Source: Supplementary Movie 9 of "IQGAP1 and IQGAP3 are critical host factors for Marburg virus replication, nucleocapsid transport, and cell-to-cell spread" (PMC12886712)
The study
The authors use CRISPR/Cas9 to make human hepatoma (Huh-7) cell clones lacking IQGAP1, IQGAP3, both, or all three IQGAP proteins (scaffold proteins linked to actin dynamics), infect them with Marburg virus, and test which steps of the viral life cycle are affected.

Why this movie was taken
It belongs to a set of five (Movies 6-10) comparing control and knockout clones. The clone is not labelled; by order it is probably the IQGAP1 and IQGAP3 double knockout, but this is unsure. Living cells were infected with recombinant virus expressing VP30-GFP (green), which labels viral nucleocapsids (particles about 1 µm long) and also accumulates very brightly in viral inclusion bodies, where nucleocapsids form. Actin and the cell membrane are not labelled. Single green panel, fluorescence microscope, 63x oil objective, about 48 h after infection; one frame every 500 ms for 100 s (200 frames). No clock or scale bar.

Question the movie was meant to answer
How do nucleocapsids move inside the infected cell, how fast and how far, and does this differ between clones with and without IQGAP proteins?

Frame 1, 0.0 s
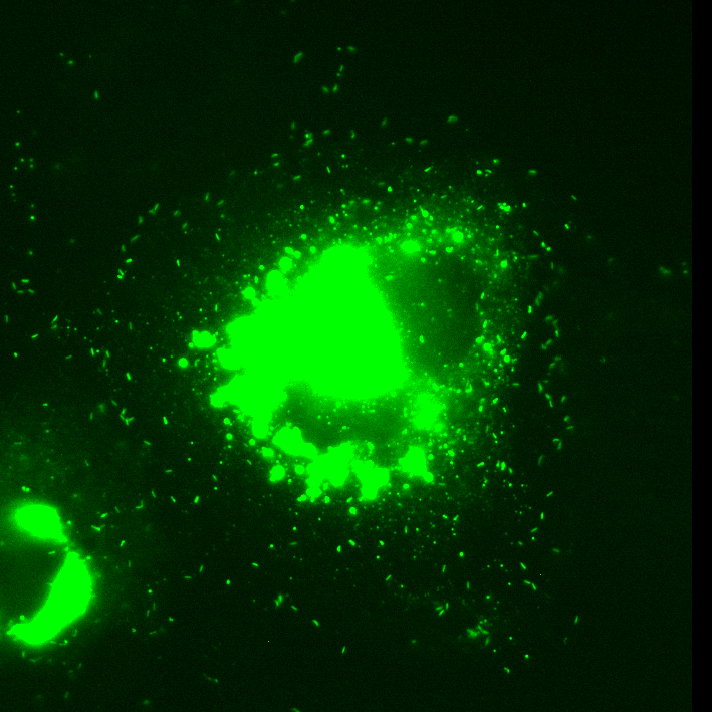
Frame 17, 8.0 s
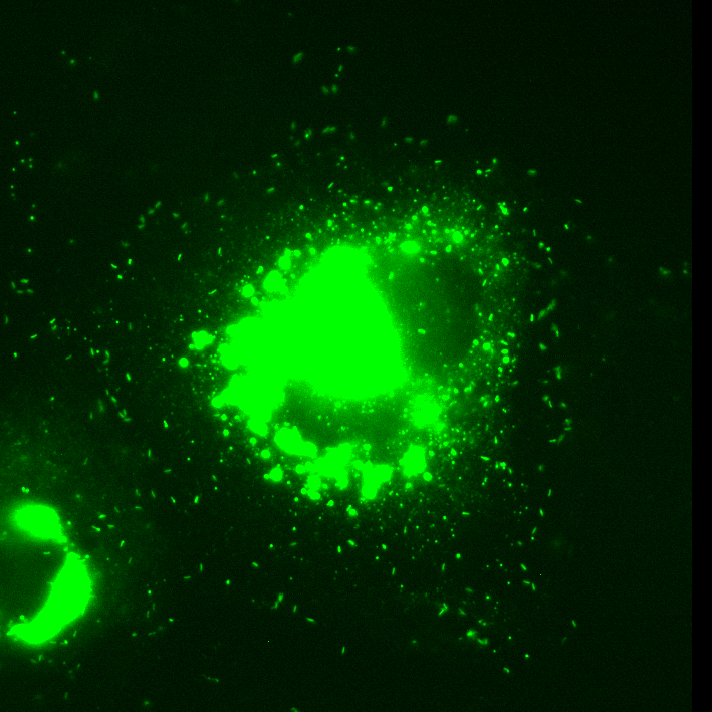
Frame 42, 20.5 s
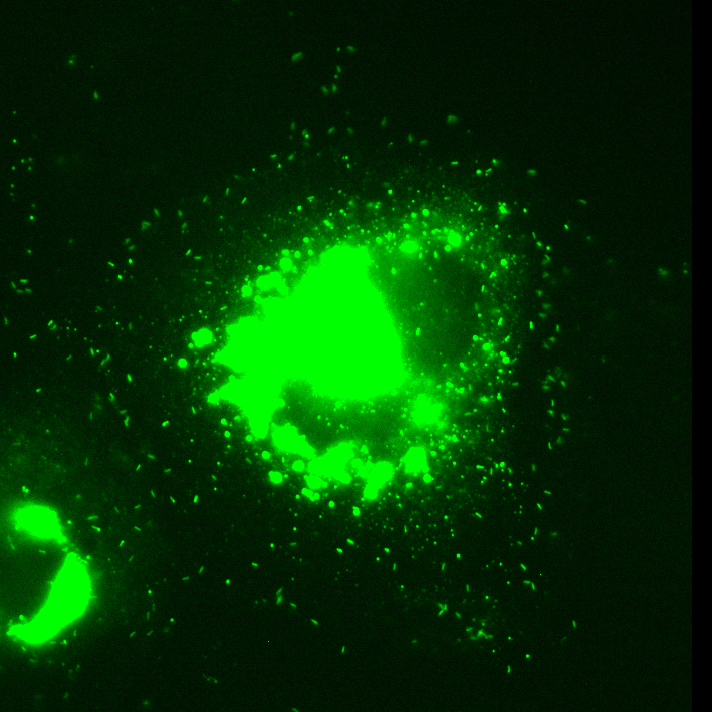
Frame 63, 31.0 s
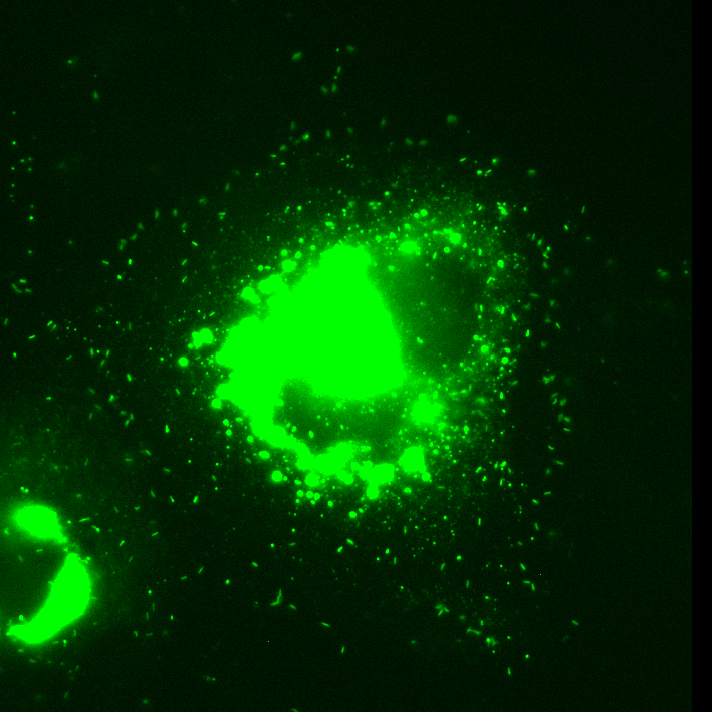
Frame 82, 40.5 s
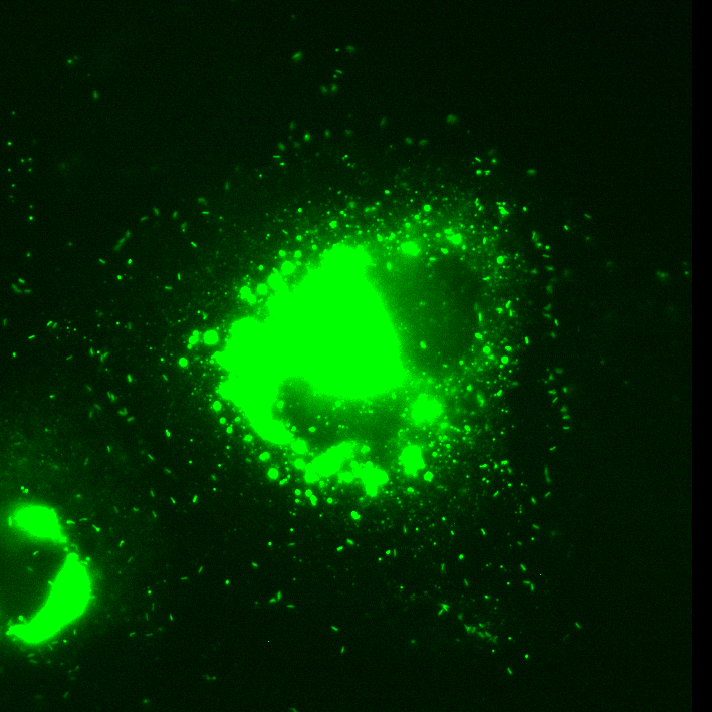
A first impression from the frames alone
Inclusion bodies shift within 100 s from angular, joined lumps to separate rounded beads. Frames: at 0-22 s the small inclusions along the upper edge and below the nucleus-like area are lumpy, joined or angular. By 76-99.5 s the same places hold rows of distinct rounded beads. Individual contacts reverse, but the overall trend is toward separate beads. Established: in other work filovirus inclusions behave like liquid organelles. Inference: loss of cytoplasmic tension, a change in inclusion material state, or illumination stress could let surface tension dominate. A liquid left alone should coarsen by fusion, so beading into more pieces is unexpected. Saturation, about 12% bleaching and slight focus drift could exaggerate the separation.

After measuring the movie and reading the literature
Viral factories appear to jostle, join and part
In one of five filmed Marburg-infected cells the bright virus factories keep shifting, appearing to join and part over 100 seconds, but a steady change from joined lumps to separate beads is weak and seen clearly on only one edge.

Marburg virus builds its nucleocapsids in inclusion bodies. The first reader saw these turn from joined lumps into separate round beads over 100 s and suspected lost tension or changed material.

The tests that cause would need cannot be run here: unsaturated 3D imaging, photobleaching recovery, cytoskeletal inhibitors, more cells. The trend itself is weak. Rounding is clear in one of three regions, the upper-left edge, and at one of two thresholds. The bottom group shows small, inconsistent changes. Whole-cell counts rise modestly; a threshold that follows bleaching enlarges the rise, but does so in control and IQGAP1-knockout cells too. A small excess remains with a fixed threshold. Simulated fading does not make beads, and drift and focus are too small to matter.

What stands out is restlessness, in one of five cells. Outlines change over 20 s by 2.2-2.3 px per outline pixel, against 0.4-1.0 in four other movies and 0.54 in the neighbour under the same light. Pixel size was not calibrated and this cell has more small free bodies, so the contrast may be overstated; the few large inclusions tracked do not separate the movies cleanly. Joining and parting of outlines nearly balance, 26-37 splits to 21-33 merges, though the net is always slightly towards splitting. One pair followed closely looks joined, parts, touches again and parts. Bleach-corrected area is nearly constant.

I therefore read the movie, at about 60%, as packed, already separate bodies being jostled, some overlapping in depth. Joining of outlines is seen; contact, material state, force and genotype are untested. Fig. 4A identifies the cell as IQGAP1+3 knockout by shape, but the triple-knockout cell is among the calmest, and each clone is represented by one movie.

The paper tracks nucleocapsids; passages read do not describe inclusion motion, and figures opened show inclusions as stills. Metapneumovirus inclusions show frequent fusion and fission; Ebola inclusions fuse and restructure at division. What could be new is only that Marburg inclusions may join and part reversibly within tens of seconds, in one cell.

A useful test: 3D unsaturated imaging of many cells per clone, with photobleaching recovery and actin or microtubule inhibitors. True contacts that fail to fuse would be worth reporting; bodies separated in depth would reduce the finding to cytoplasmic stirring.

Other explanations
1. Real net beading by loss of tension or change of material: local rounding and positive net splitting fit; no robust whole-cell or bottom trend; no physical readout. About 15%.
2. Bleaching and saturation shrinking outlines: fixed-threshold area falls about 11%, so it probably contributes (about 60%), but simulated dimming adds no beads and contacts reverse; sole cause about 10%.
3. IQGAP1+3 loss makes inclusions mobile: the only cell of this clone measured is the most restless; the all-KO cell, lacking the same two proteins, is calm. n=1 per clone. About 7%.
4. Light stress, or this cell rounding or entering division: restless from the start, neighbour at the same dose calmer. Ebola inclusions restructure at division, but cell-cycle state cannot be read here. About 8%.

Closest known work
Nearest: PMC9239117 (opened, passages). HMPV inclusions show frequent fusion and fission in live cells, with more fission at 72 than 24 h. Same: inclusions of a negative-strand virus join and part. Differs: another virus, 10-min recordings, events scored as true fusion and fission. Left as possibly new: reversible joining of outlines within tens of seconds for Marburg, in one cell, without proof of contact.
PMC10288931 (opened, passages): Ebola inclusions are spherical liquid organelles that fuse, and disperse and re-fuse at cell division. Same family and VP30-GFP label; no touch-and-part in passages read.
PMC4199773 (opened, passages): Marburg inclusion morphology alters when NP cannot bind Tsg101, with less IQGAP1 recruitment; no rapid inclusion jostling in passages read.
PMC5498545 (abstract only): rabies Negri bodies are spherical and fuse. PMC6367235 (abstract only): actin regulator cofilin in HPIV3 inclusion formation.

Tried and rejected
Duplicated frames, drift, focus loss: not the cause. Simulated bleaching: adds no beads. Bleach-tracked count: tau 0.57-0.58 here but 0.52-0.63 in control and IQGAP1-KO cells, so not accepted as proof. Lobes per object: no consistent trend. Bottom and left regions: no consistent rounding. Large round inclusions: 2 tracks here, and no clean separation from other movies. A first split/merge run gave no output and was rewritten as a check. Not done: pixel-size calibration; trend test that allows for correlation between frames.

